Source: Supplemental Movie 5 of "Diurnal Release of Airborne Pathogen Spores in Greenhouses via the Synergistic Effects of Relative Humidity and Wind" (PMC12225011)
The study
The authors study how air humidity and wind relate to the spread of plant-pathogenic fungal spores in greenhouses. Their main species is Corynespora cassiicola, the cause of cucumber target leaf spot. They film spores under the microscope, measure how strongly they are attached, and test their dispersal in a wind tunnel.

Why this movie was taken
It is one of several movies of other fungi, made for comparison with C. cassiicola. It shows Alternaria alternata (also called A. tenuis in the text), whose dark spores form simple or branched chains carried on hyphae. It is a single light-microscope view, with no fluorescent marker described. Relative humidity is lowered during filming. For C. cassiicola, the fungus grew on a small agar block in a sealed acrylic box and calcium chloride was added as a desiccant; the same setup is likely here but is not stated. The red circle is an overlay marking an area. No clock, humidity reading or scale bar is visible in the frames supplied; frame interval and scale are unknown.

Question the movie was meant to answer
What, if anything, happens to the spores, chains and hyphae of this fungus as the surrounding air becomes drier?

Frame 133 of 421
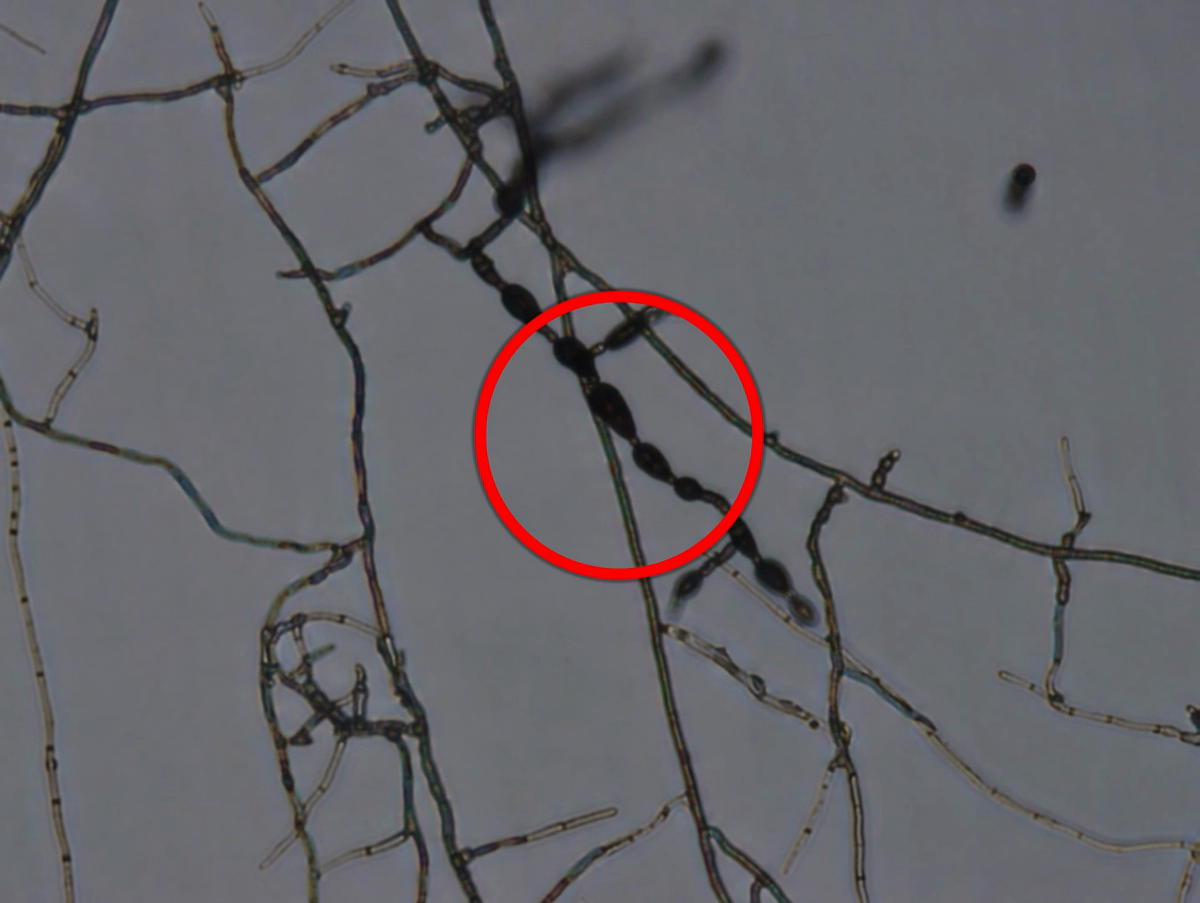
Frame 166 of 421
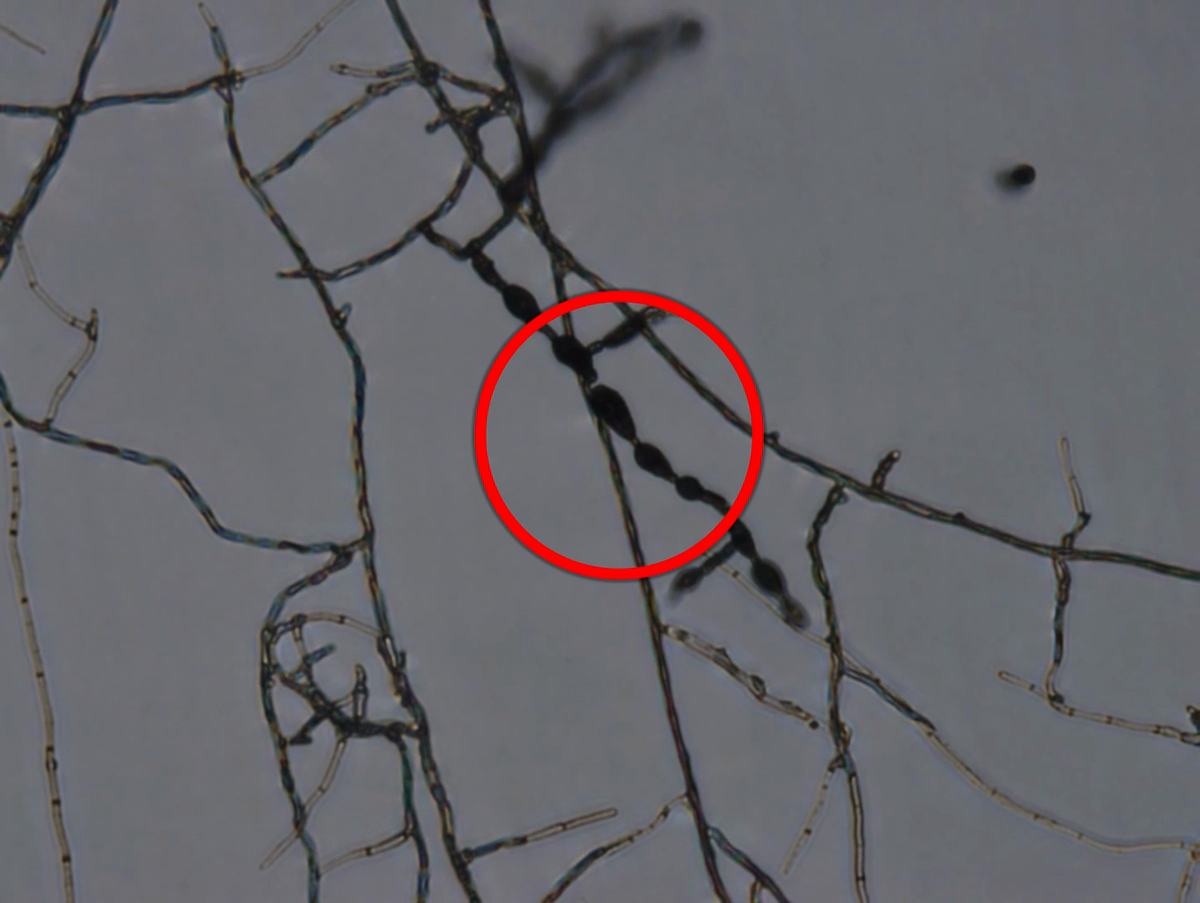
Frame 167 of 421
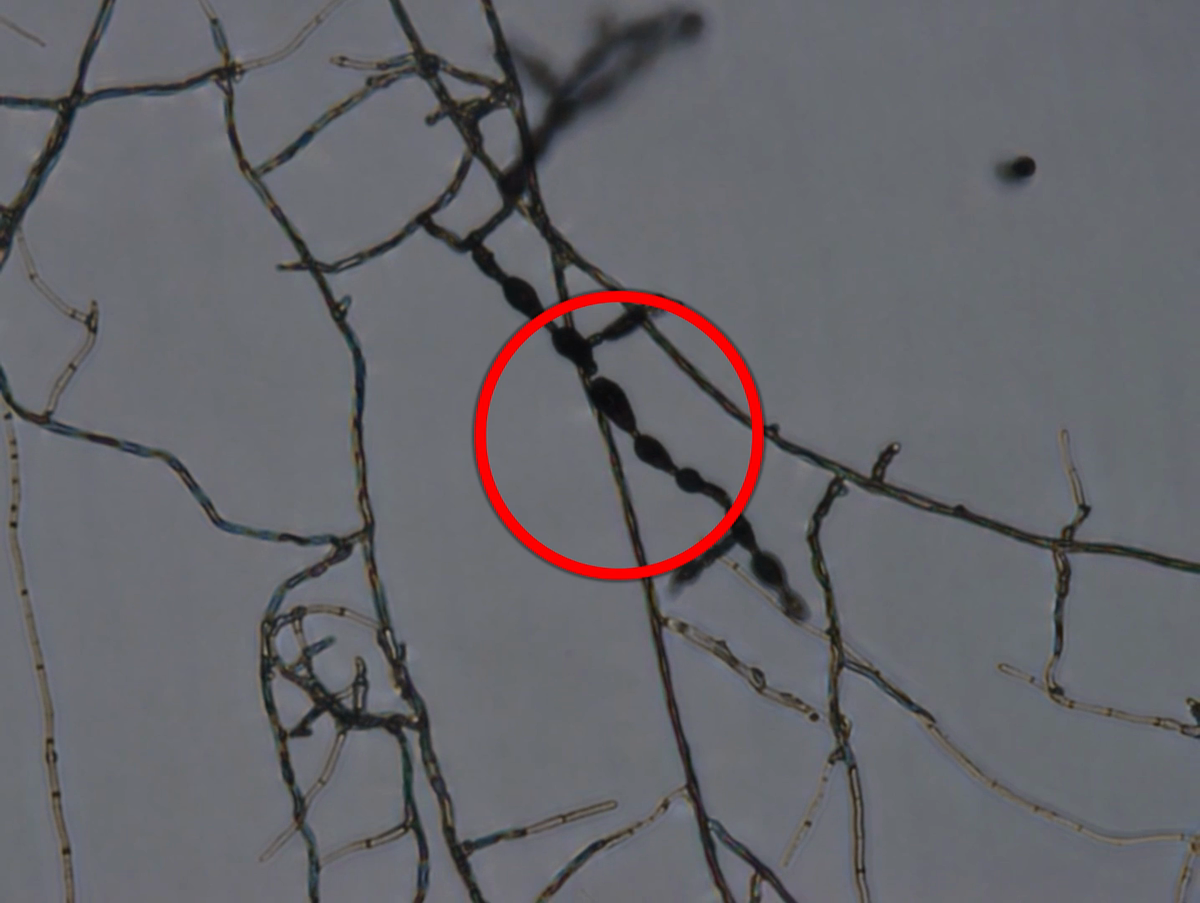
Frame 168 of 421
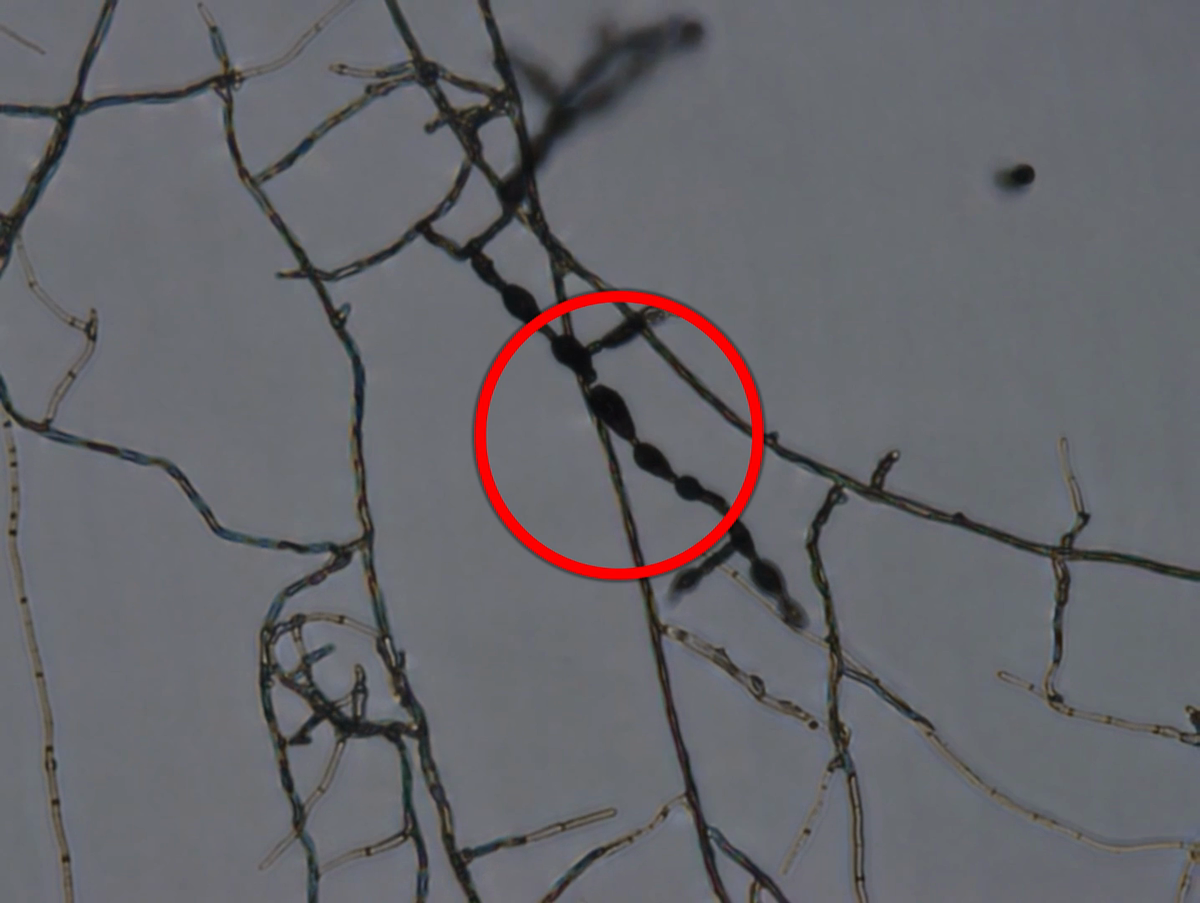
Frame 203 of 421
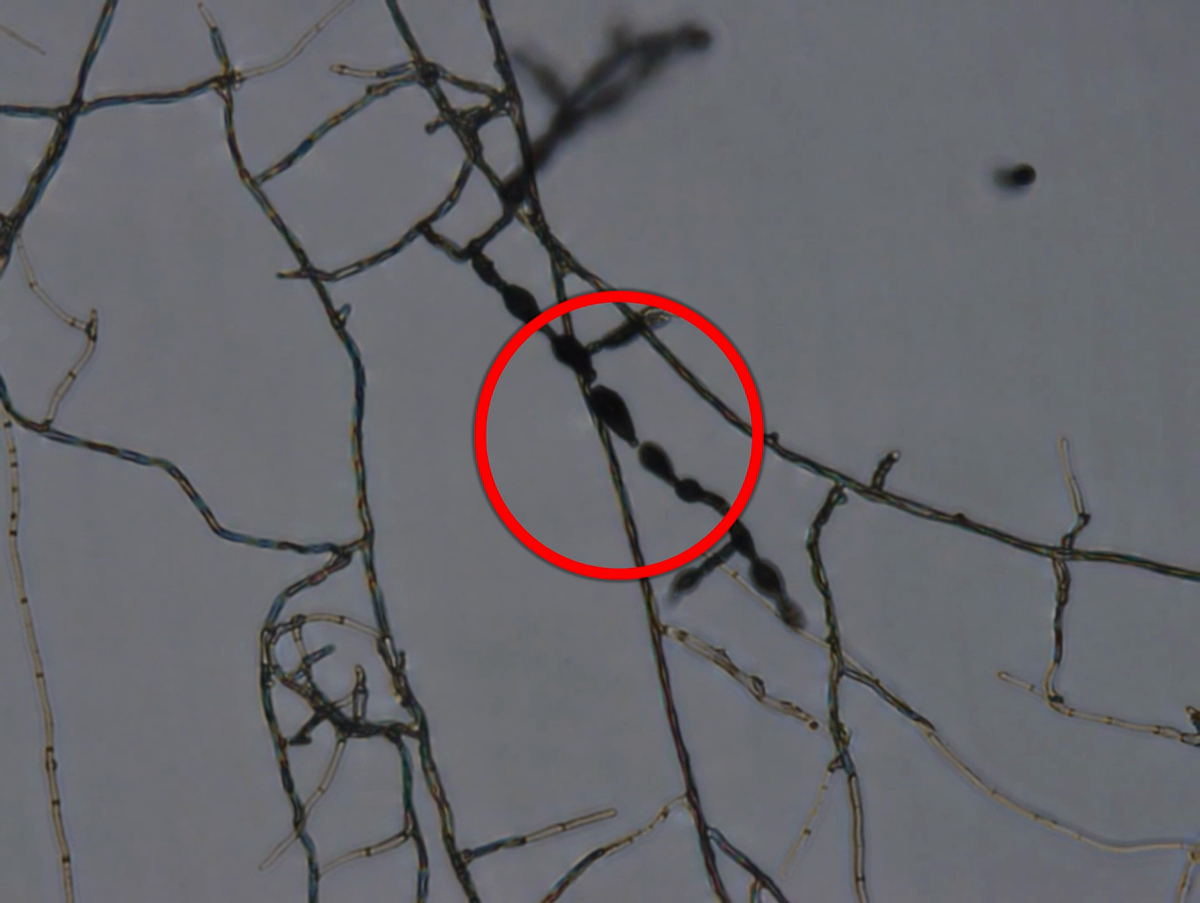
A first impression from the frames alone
The chain breaks around a pinned spore, with neighbours retreating in opposite directions. Frames: the large conidium on the crossing hypha hardly moves. Its inner neighbour draws back toward the chain base (gap open between 145 and 157), and its outer neighbour later shifts toward the chain's far end (joined at 169, parted at 181; notes place this at 171-172). The far end stays almost still. Inference: the chain is held at its base, at the middle spore and near its outer end, so shrinkage between these holds becomes tension at the necks. Local contacts, rather than only intrinsic septum weakness, could then decide which neck fails. Interesting because a sporulating mat would break its own chains as it dries, without wind.

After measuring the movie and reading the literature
A drying spore chain snaps beside one spore
In one drying chain of Alternaria spores, the links on both sides of a single stationary spore snapped while the spores shrank, with small recoils suggesting strain, but whether being held there caused the breaks is untested.

The test that would settle this, drying free and surface-touching Alternaria chains of equal age side by side, was not done, and no second movie of the species exists. What follows is one chain with two breaks.

The chain lies across a hypha. As it dries it parts on each side of one large conidium, B: 2 of 9 sampled necks. Movements were measured against hyphae that agree within 0.45 px, and neither break coincides with a field jump or refocusing.

The inner neck pales slowly, then parts at frames 144-146, when its two conidia move apart by about 0.7 and 1.2 px. The outer neck parts between frames 171 and 172: the outer neighbour jumps about 3 px, mostly sideways, and turns about 5 degrees, while B hardly moves. Attached to neither neighbour, B then stays within about 1 px. Before the breaks the spores shrank and the outer neck lengthened by about a quarter, partly because tapered ends thin. The spore centres themselves came slightly closer. The far end is not still as first described; the still outer point is the branching conidium.

The recoils suggest stored load, and shrinkage between still points would supply it. Movie S1, another fungus, shows a spore staying in place while the stump retreats about 21 px. The free-standing chain in S2 bends without parting.

Several results count against holding as the deciding factor. Two other S1 chains in the same droplet-bearing plane shrink and twist without parting. The next neck out in the Alternaria chain stretched more and survived. The hypha beneath B shows no pull beyond 0.3 px. The source paper reports C. cassiicola links several-fold weaker when dry, so weakening alone might suffice. Whether B was held by the hypha or by the chamber wall is unknown; if by the wall, the effect is partly made by the chamber.

The paper already reports chain breakage in this movie and prints stills of it, attributing release to jerks and failures to age and link strength. It does not describe the recoil or the stationary spore. Only that paper was opened; seven searches found nothing closer, and older work could not be reached. What remains is a measured example of a known event, with an untested mechanical idea.

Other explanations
1. Drying weakens the links and the weakest fail wherever they are; holding irrelevant (about 30%). For: Table S4 dry loads 20-100 versus wet 450-550, survival of C-D, unbroken S1 chains, paper's age hypothesis. Against: recoil at both breaks shows stored load, and load needs some resistance. Two adjacent necks of 9 could be chance with one chain.
2. Gas-phase jerk shakes the neck loose (about 12%). For: sudden events at 145-146 and 171-172; the paper favours it. Against: slow neck change first; no bubble seen, though the spores are too dark to exclude one.
3. Drift, focus or splice artefact (under 3%): breaks do not coincide with field jumps or the focus change at about 179-182.
4. Inner neck only hidden by overlap (about 5%): a clear gap off the hypha by frames 157-166.
Separate question, what keeps B in place: hypha or chamber wall, undecided. Droplets lie on a wall near the spores in S1, S3, S7 and loose spores stay in focus in S4 and S7, but no droplets are seen in Movie 5, where B overlies a hypha. If the wall holds it, the effect is partly a chamber artefact.

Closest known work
Only PMC12225011 (the source) was opened. Same: chain breakage of A. alternata on drying, in this movie; links weaker when dry in C. cassiicola; strength tests with fixed chains. Left as new: timing and tracking of two breaks flanking one stationary conidium, opposite recoil, and the untested idea that holding points matter. Seen as search openings only, not opened: PMC9785730 (powdery mildew conidium collection), PMC5777488 (moss humidity-driven spore release), PMC9500921 (Alternaria counts and weather). Seven searches found nothing closer. From memory, a lead only: Meredith's 1960s papers on hyphomycete release on drying, not reachable here.

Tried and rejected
Claim that held chains in general break and free ones do not: dropped, because two S1 chains did not part and the free comparisons are 1 S2 chain of another species and 1 blurred chain here. S3's tip lies beside droplets, so it is not counted as free. First reader's still far end: rejected. Hypha pull: none, at most 0.3 px. Patch registration of E lay near the overlay circle and was replaced. Small-disk segmentation merged A and B with the hypha, redone. S1 patch registration and its frame-951 gap were confounded by drift and brightness, replaced.

